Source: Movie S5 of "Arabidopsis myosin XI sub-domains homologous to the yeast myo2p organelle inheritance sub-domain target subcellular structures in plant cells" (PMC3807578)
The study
The authors fuse YFP to a 42-amino-acid piece of the myosin XI tail (the PAL sub-domain, without the motor), express the fusions transiently in Nicotiana benthamiana leaves by Agrobacterium infiltration, and examine where they go and how organelles behave.

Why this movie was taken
Leaf epidermal cells were infiltrated with four strains together: YFP-PAL of Arabidopsis XI-H, XI-I and XI-K (all yellow) and an mCherry marker (red; mitochondria according to the caption). Not every cell expresses every construct. The caption points out a YFP-expressing cell and, to its right, a cell with the red marker but no YFP expression. Single merged view, small within a black frame; spinning disc confocal, 60X objective, 25 frames at 0.2 s intervals (about 5 s). The file appears to repeat frames. No scale bar or printed clock.

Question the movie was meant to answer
How do labelled structures behave over time in cells with the YFP fusions compared with a cell having only the red marker?

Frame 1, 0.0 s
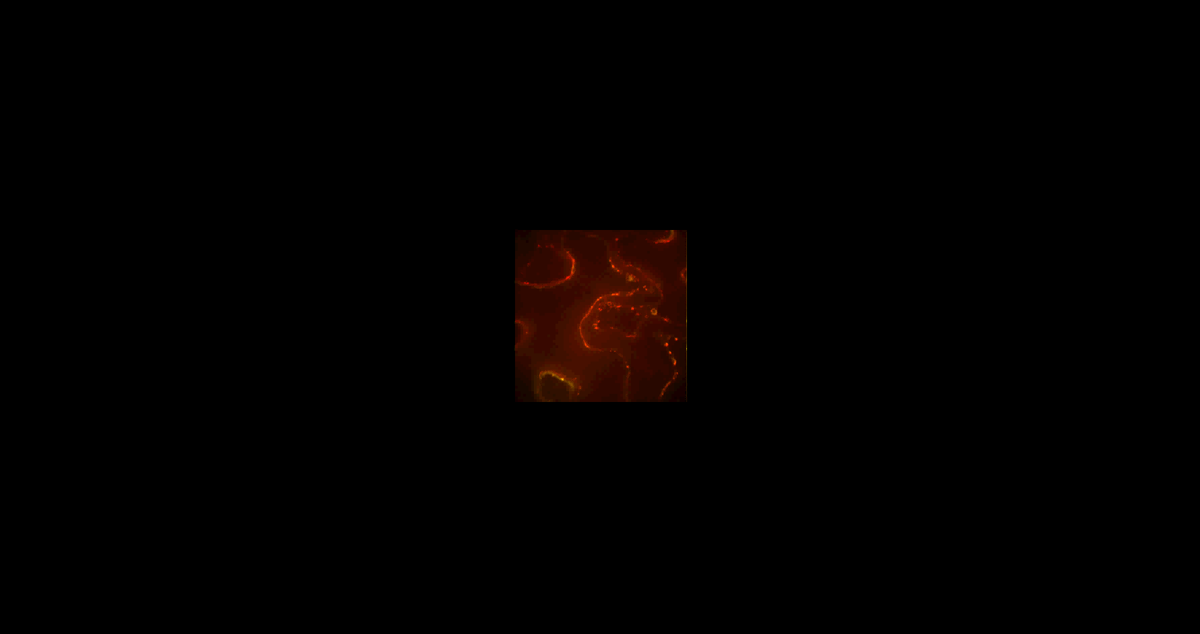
These are leaf epidermal pavement cells, each with a huge vacuole that presses the cytoplasm into a thin layer under the wall, plus strands that cross the vacuole. In such cells, class XI myosins are known to carry organelles along actin bundles and drive cytoplasmic streaming. The motor domain walks on actin, while the tail helps select cargo. The YFP-PAL fragments keep a piece of the tail but no motor, so they could occupy cargo or partner sites and leave native myosins less able to pull. The neighbour expressing only the mCherry marker serves as the internal control.

At this moment the organelles occupy the thin cytoplasm around dark, vacuole-filled interiors. In the central and right-hand cells, mCherry marks separate dots and short rods strung along the cell edge and probably along strands, as expected of mitochondria, although small ring-shaped bodies would also suit Golgi stacks. The lower-left cell has by far the highest YFP relative to mCherry, in a cortical band with one bright spot, so it probably expresses the fusions. The upper-left cell has a more continuous mCherry rim, with no more YFP relative to mCherry than the central cell. Two larger round bodies carry clearly more YFP-channel signal than the mCherry dots around them; their identity is uncertain. A single frame cannot show whether anything is moving or stalled.

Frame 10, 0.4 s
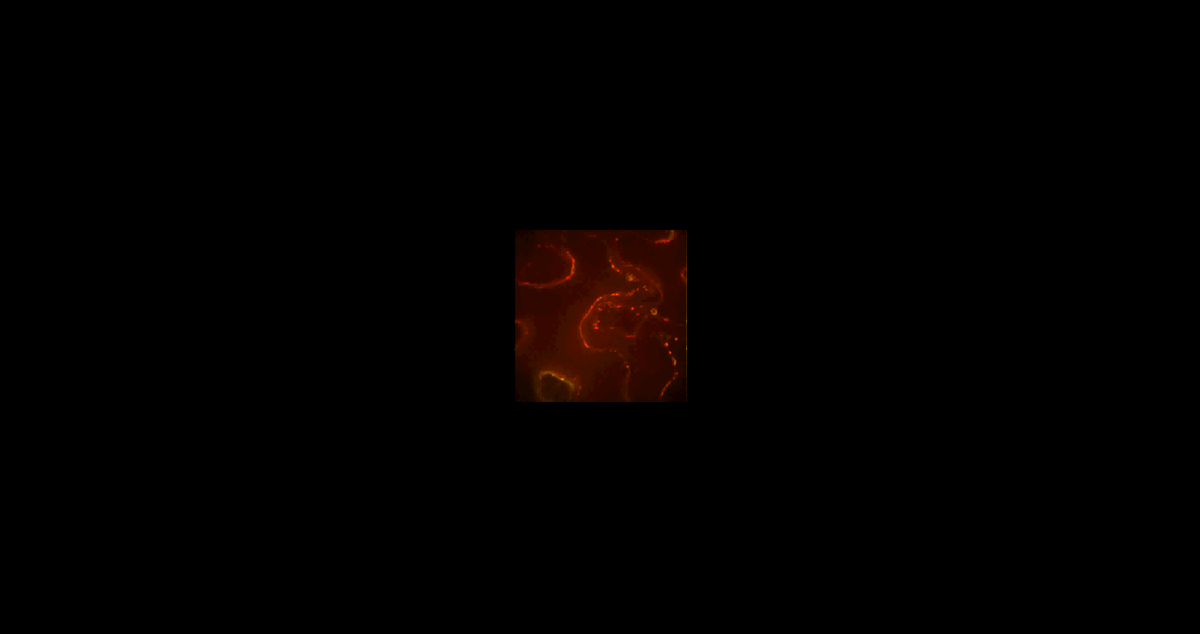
No organelle has visibly moved in any of the cells. The mCherry bodies in the central and right-hand cells keep the same spacing along the cortex, the small cluster inside the central cell keeps its arrangement, and the YFP-rich band in the lower-left cell holds its shape. In other leaf epidermal cells, myosin XI can drive organelles at up to several micrometres per second, enough for a fast runner to shift by about its own length or more in 0.4 s, but many pause or only jiggle in place.

One thing does change: the bright YFP spot in the lower-left cell's band dims by about a fifth while the band beside it holds steady. The spot is thus probably a separate labelled body that shifts slightly in or out of focus, rather than a fixed thickening of the band. The stillness elsewhere is not yet evidence that the PAL fragments block transport, because bodies in the cells with little or no YFP are equally still. A real effect would require organelles to travel in the mCherry-only cell while those in the YFP cell stay put.

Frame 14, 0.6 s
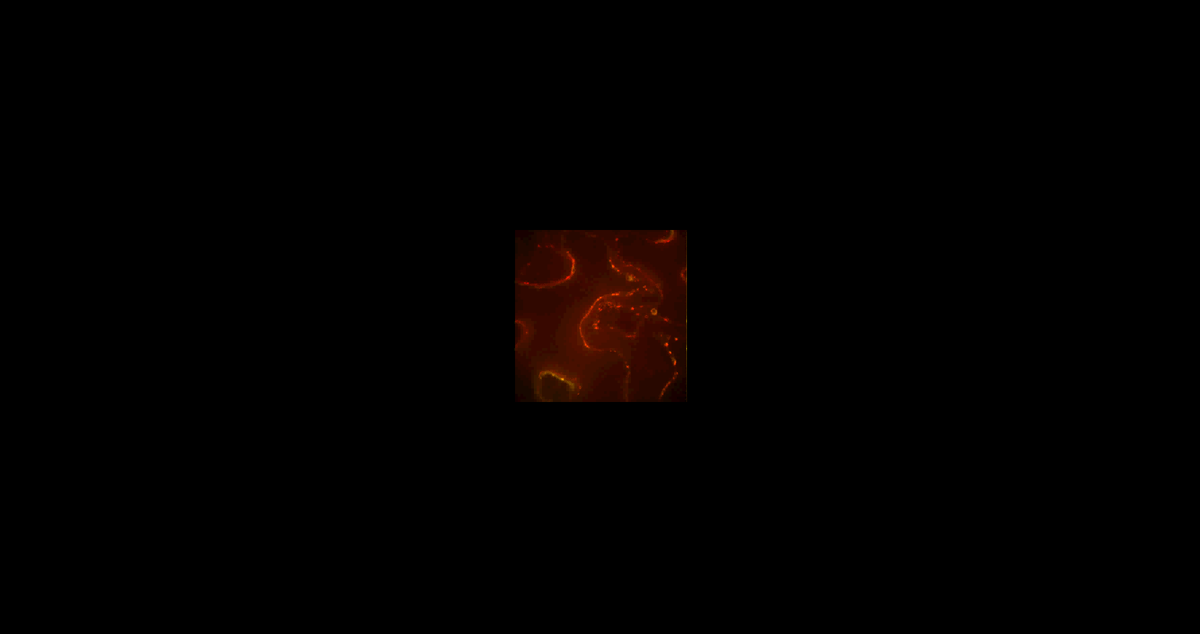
The organelles in both the central, mostly mCherry-only cell and the strongly YFP-positive lower-left cell still hold their positions. In the central cell, the bodies along the cortical rim and the loose clusters further inside keep their spacing. The short rod near its lower side looks slightly more broken, but it has not shifted, and the difference is no larger than compression flicker, so I would not read it as a mitochondrion bending or dividing. The YFP-rich band is unchanged, and its bright spot has regained part of the brightness it lost, within the range of small fluctuations.

No organelle shows a directed run over this interval, as a myosin-driven one would if it were moving fast. Pausing, tethering to the cortex or slow drift would all look like this over 0.2 s. With the control cell equally quiet, the frames still cannot separate an effect of the PAL fragments from ordinary pausing.

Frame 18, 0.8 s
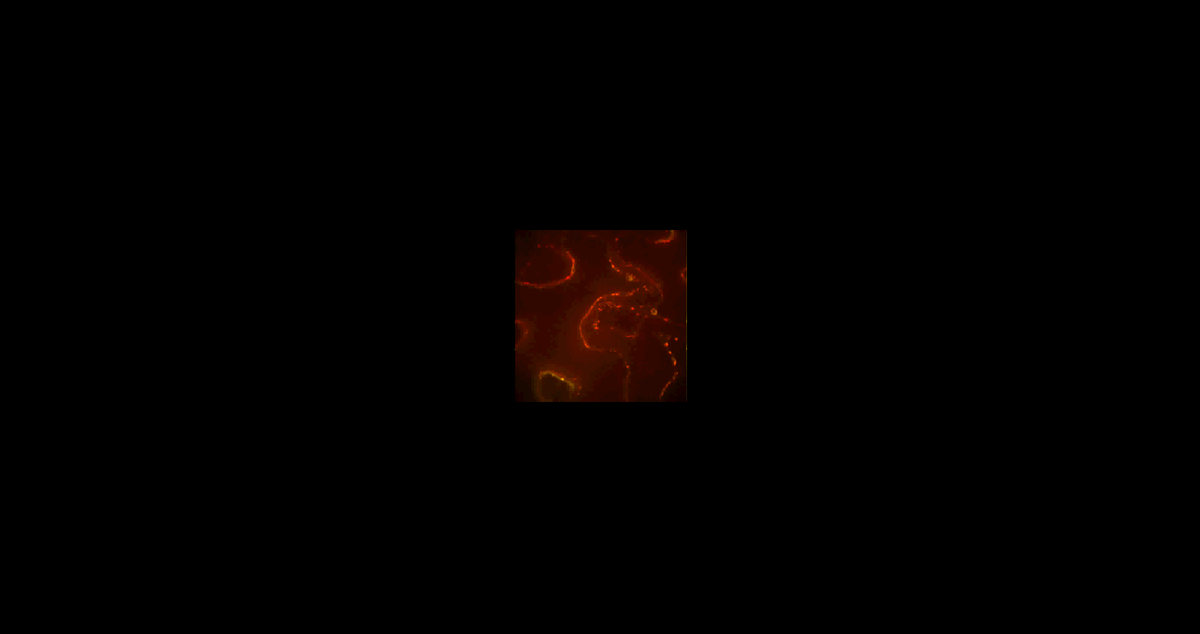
The mCherry organelles in the central, mostly mCherry-only cell stay put for another 0.2 s. The cortical string, the inner group of three or so bodies and the short rod near the lower side all keep their places, and so does the YFP-rich band in the lower-left cell, whose bright spot is back near its starting brightness. Nothing makes a directed, myosin-like run in either cell, so the control still gives no moving baseline against which to judge the PAL fragments.

Within the cluster just inside the central cell's upper edge, one body stands out clearly as a small ring. It has had the same dim centre in the same place since 0.0 s, so it is a persistent hollow or looped body rather than an organelle changing shape. Such a ring could be a Golgi stack seen face-on, a looped mitochondrion, or mitochondria pressed around a small plastid. Without a scale bar, the shape alone cannot settle which marker this is.

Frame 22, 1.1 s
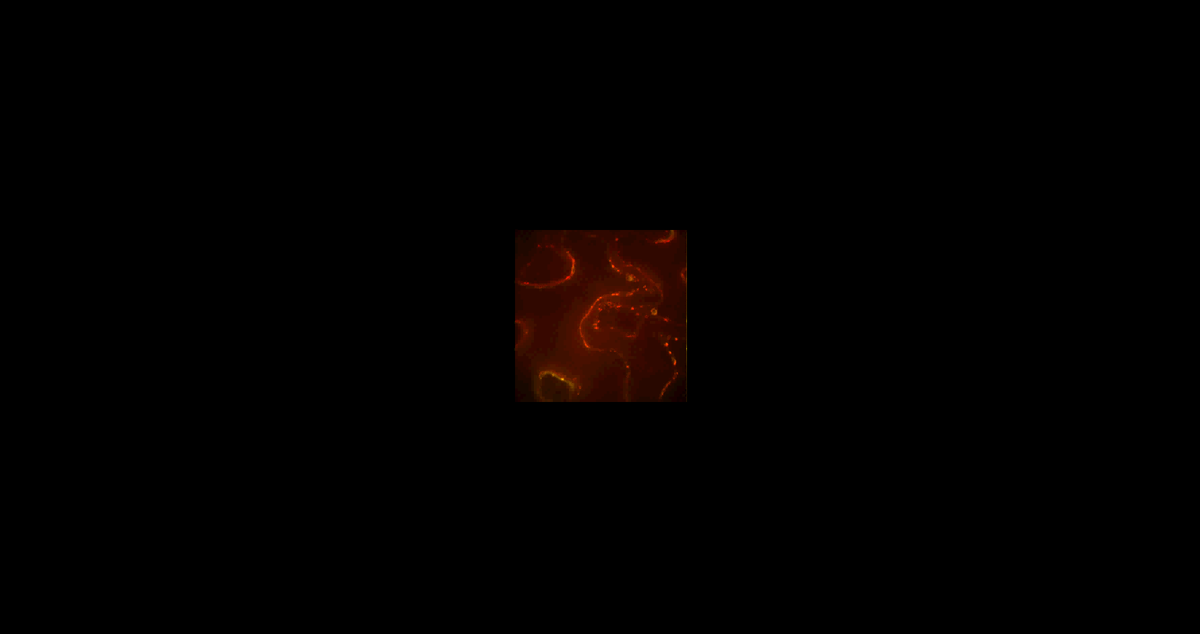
The mCherry organelles in the central, mostly mCherry-only cell are still parked. Its cortical string, the inner trio and the short rod keep their places, and in the lower-left cell the YFP-rich band does the same. The ring near the central cell's upper edge also persists in place, which fits a real hollow or looped body.

A steady myosin XI run at a few micrometres per second would by now have carried an organelle several micrometres, and none has gone even a noticeable fraction of its own width. Published mean speeds for Golgi and mitochondria in N. benthamiana are 0.6–1.5 micrometres per second (PMC4591342), so even average traffic should have moved bodies by roughly a micrometre. That makes sustained streaming of these organelles in this plane unlikely. Because the control cell is as still as the YFP cell, the stillness cannot be credited to the PAL fragments; tethering, long pauses or generally low streaming in this tissue remain possible.

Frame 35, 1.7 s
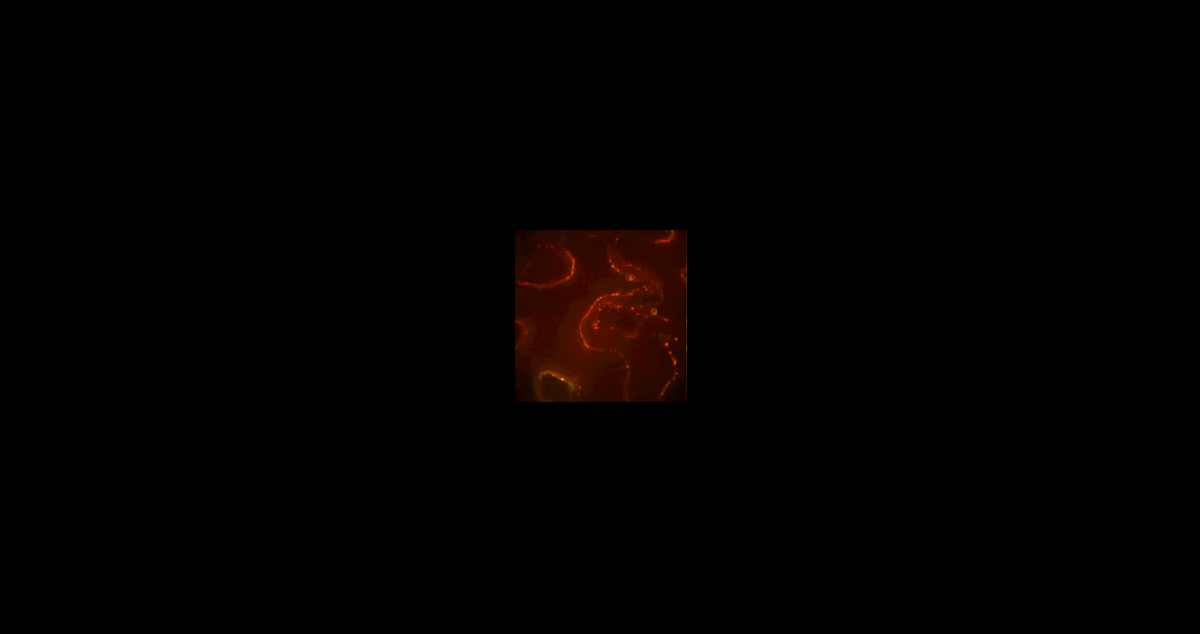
The organelles stay parked in every cell for another 0.6 s. In the central, mostly mCherry-only cell, the cortical string, the inner trio, the ring and the short rod all keep their places, and so do the two round bodies carrying both signals. The YFP-rich band in the lower-left cell is equally fixed, and its bright spot remains close to its starting brightness, so the control still offers no moving baseline for judging the PAL fragments.

The stillness is also uniform: no organelle shows even a clear wobble, whereas in living leaf epidermis a mixed population usually includes some that jiggle or dart while others pause. Organelles held by cortical tethers or crowded cytoplasm could wobble too little to resolve in so coarse an image. Such agreement across cells with different expression points to a cause shared by the tissue, such as low streaming under these imaging conditions, more than to the PAL fragments, though this is a guess.

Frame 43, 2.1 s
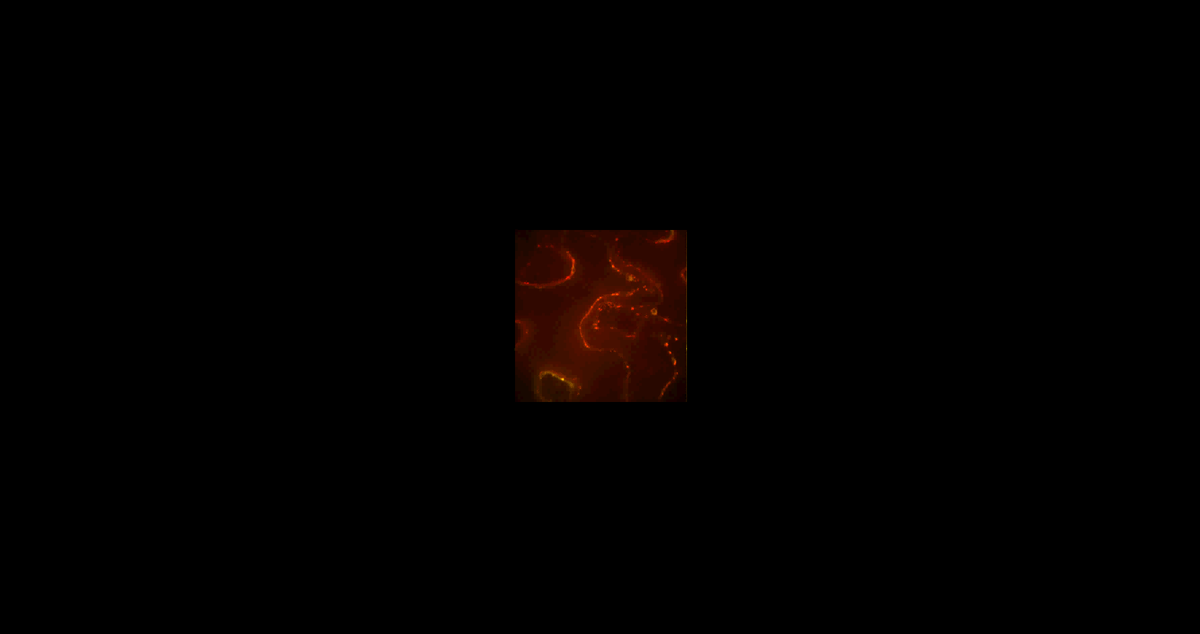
The mCherry organelles remain parked for another 0.4 s in both the lower-left YFP-positive cell and the central, mostly mCherry-only cell. In the central cell, the cortical string, the inner trio and the short rod keep their places, and the YFP-rich band holds its shape, so there is still no directed myosin-type run to compare between cells. The band's bright spot, however, has risen to about a tenth above its starting level while the band beside it has not. A labelled body settling further into the focal plane would do this; a true gain of fusion protein is less likely so quickly.

The small ring near the central cell's upper edge keeps its dim centre and its place, although its rim looks less even. The larger round body toward the right of the central cell, carrying both signals, keeps its hollow outline too. It could be a plastid or a vesicle with labelled material around its surface, but overlapping signals alone do not show that PAL fragments bind it.

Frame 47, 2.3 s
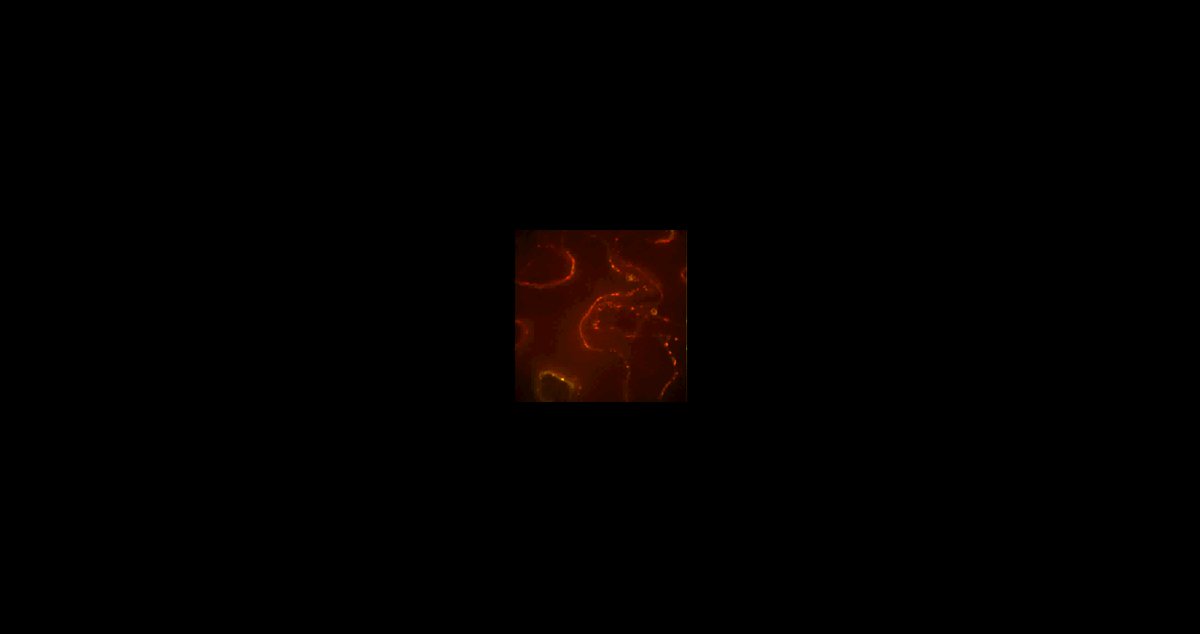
The mCherry organelles stay parked for another 0.2 s in both the YFP-positive lower-left cell and the central, mostly mCherry-only cell. The paired bodies on the central cell's upper cortex, the inner trio, the small ring and the short rod all keep their places, as does the YFP-rich band, so there is still no moving control to set against the PAL fragments. The bright YFP spot climbs again, to about a fifth above its starting level, with no matching rise along the band. This supports a small, separate labelled body at the cortex rather than a change in the whole cytoplasmic layer.

The left cortex of the central cell carries mCherry as an almost continuous line with brighter beads in it, not only as separate bodies. The thin cytoplasm between vacuole and wall is seen edge-on there, so the line could be tightly packed organelles blurring together, or some marker left in the cytosol. If organelles are packed that closely, short shifts along the line would be hard to detect, making the separate bodies the better test of transport.

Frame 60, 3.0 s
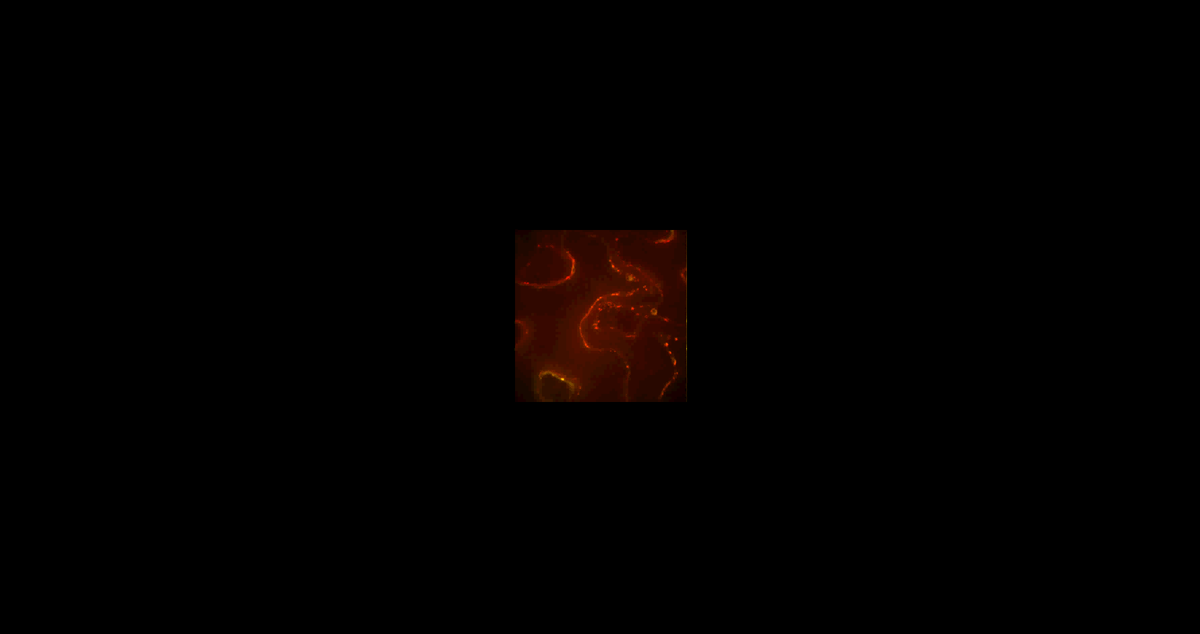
The mCherry organelles stay parked in both the YFP-positive lower-left cell and the central, mostly mCherry-only cell, including those in the crowded left cortex. The brighter beads serve as landmarks there and keep their spacing and places, so there is no sign of bulk flow carrying organelles along that thin cytoplasm. Dim material between beads could still slide unseen. In the lower-left cell the bright YFP spot stays at its raised level without travelling along the band.

The inner trio, the short rod and the isolated body on the lower cortex are equally fixed. Organelles loosely suspended in living cytoplasm would be expected to jiggle even without myosin, so losing motor pull alone would not readily explain such complete stillness. Firm tethering to actin, ER or the cortex could, and so could a wobble smaller than about a tenth of a body width, which would go unseen here. With the control cell just as quiet, an effect specific to the PAL fragments remains untested.

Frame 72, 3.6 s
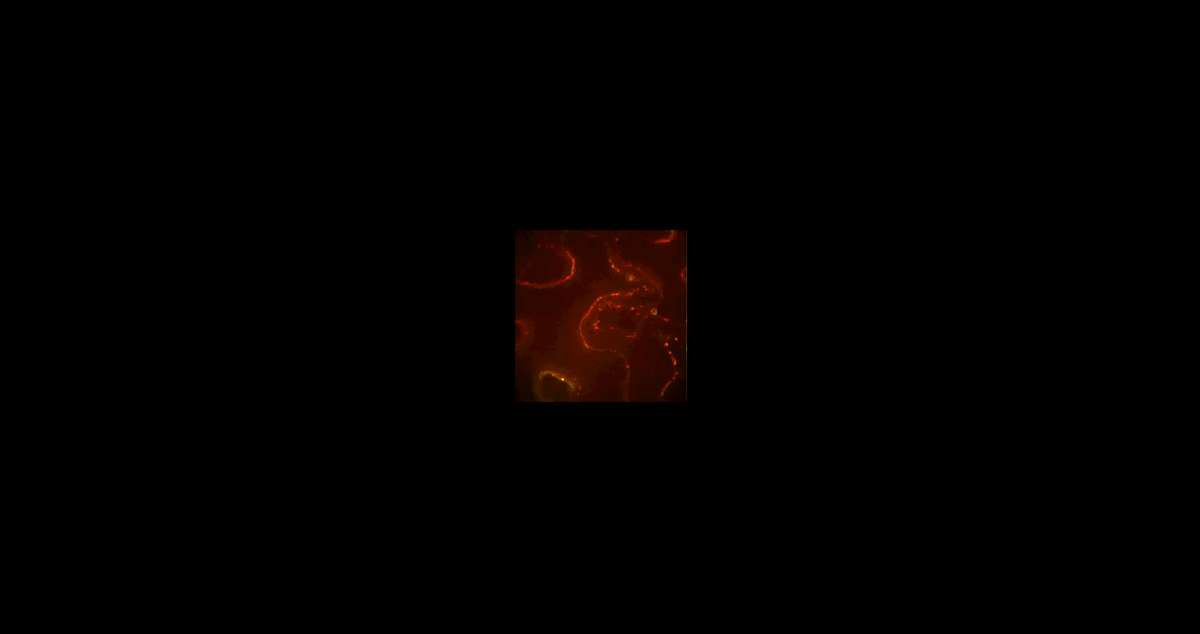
The organelles stay parked through another 0.6 s in both the YFP-positive lower-left cell and the central, mostly mCherry-only cell. In the central cell, the cortical beads, the inner trio, the short rod and the isolated body on the lower cortex keep their places, as does the YFP-rich band, and its bright spot stays about a fifth to a quarter above its starting level. The control therefore still shows no myosin-like run that the PAL fragments could be seen to suppress.

A faint mCherry trace runs from the small body beside the inner trio toward the short rod. It has lain there since 0.0 s, so it is not a new strand. It probably marks a thin strand of cytoplasm or the edge of the hazier cytoplasm on one side, which would place these bodies along a structure rather than loose in the cell. In other leaf cells such strands contain actin bundles and are common routes for fast organelle traffic, yet nothing travels here.

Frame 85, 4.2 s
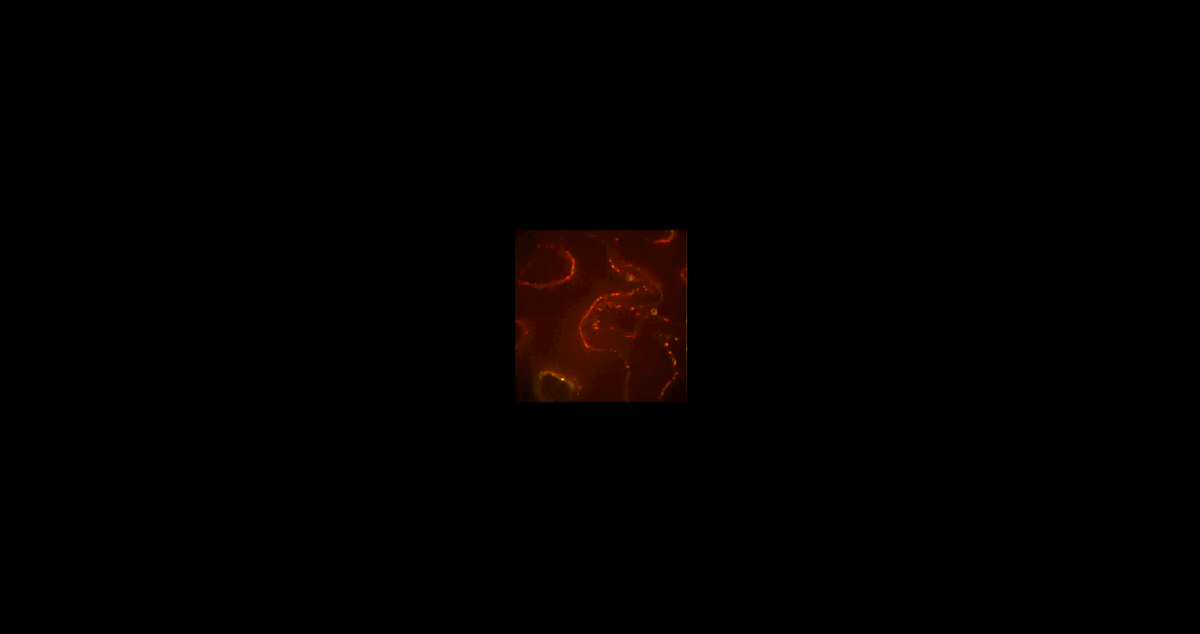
The organelles stay parked for another 0.6 s in both the YFP-positive lower-left cell and the central, mostly mCherry-only cell. The cortical beads, the inner trio, the short rod and the lone body on the lower cortex keep their places, as does the YFP-rich band, whose bright spot holds its raised level. Neither cell shows a myosin-like run, so the PAL fragments' effect on transport is still untested here.

The faint trace between the small inner body and the rod is still present with both ends fixed, only slightly dimmer, so a standing cytoplasmic strand or the edge of a cytoplasmic layer remains the likely reading. In the crowded area near the central cell's upper edge, the small ring keeps the same place and dim centre. One looped or hollow organelle among close neighbours fits this better than a group of organelles only sometimes drawn as a ring, and there is no sign of it remodelling.

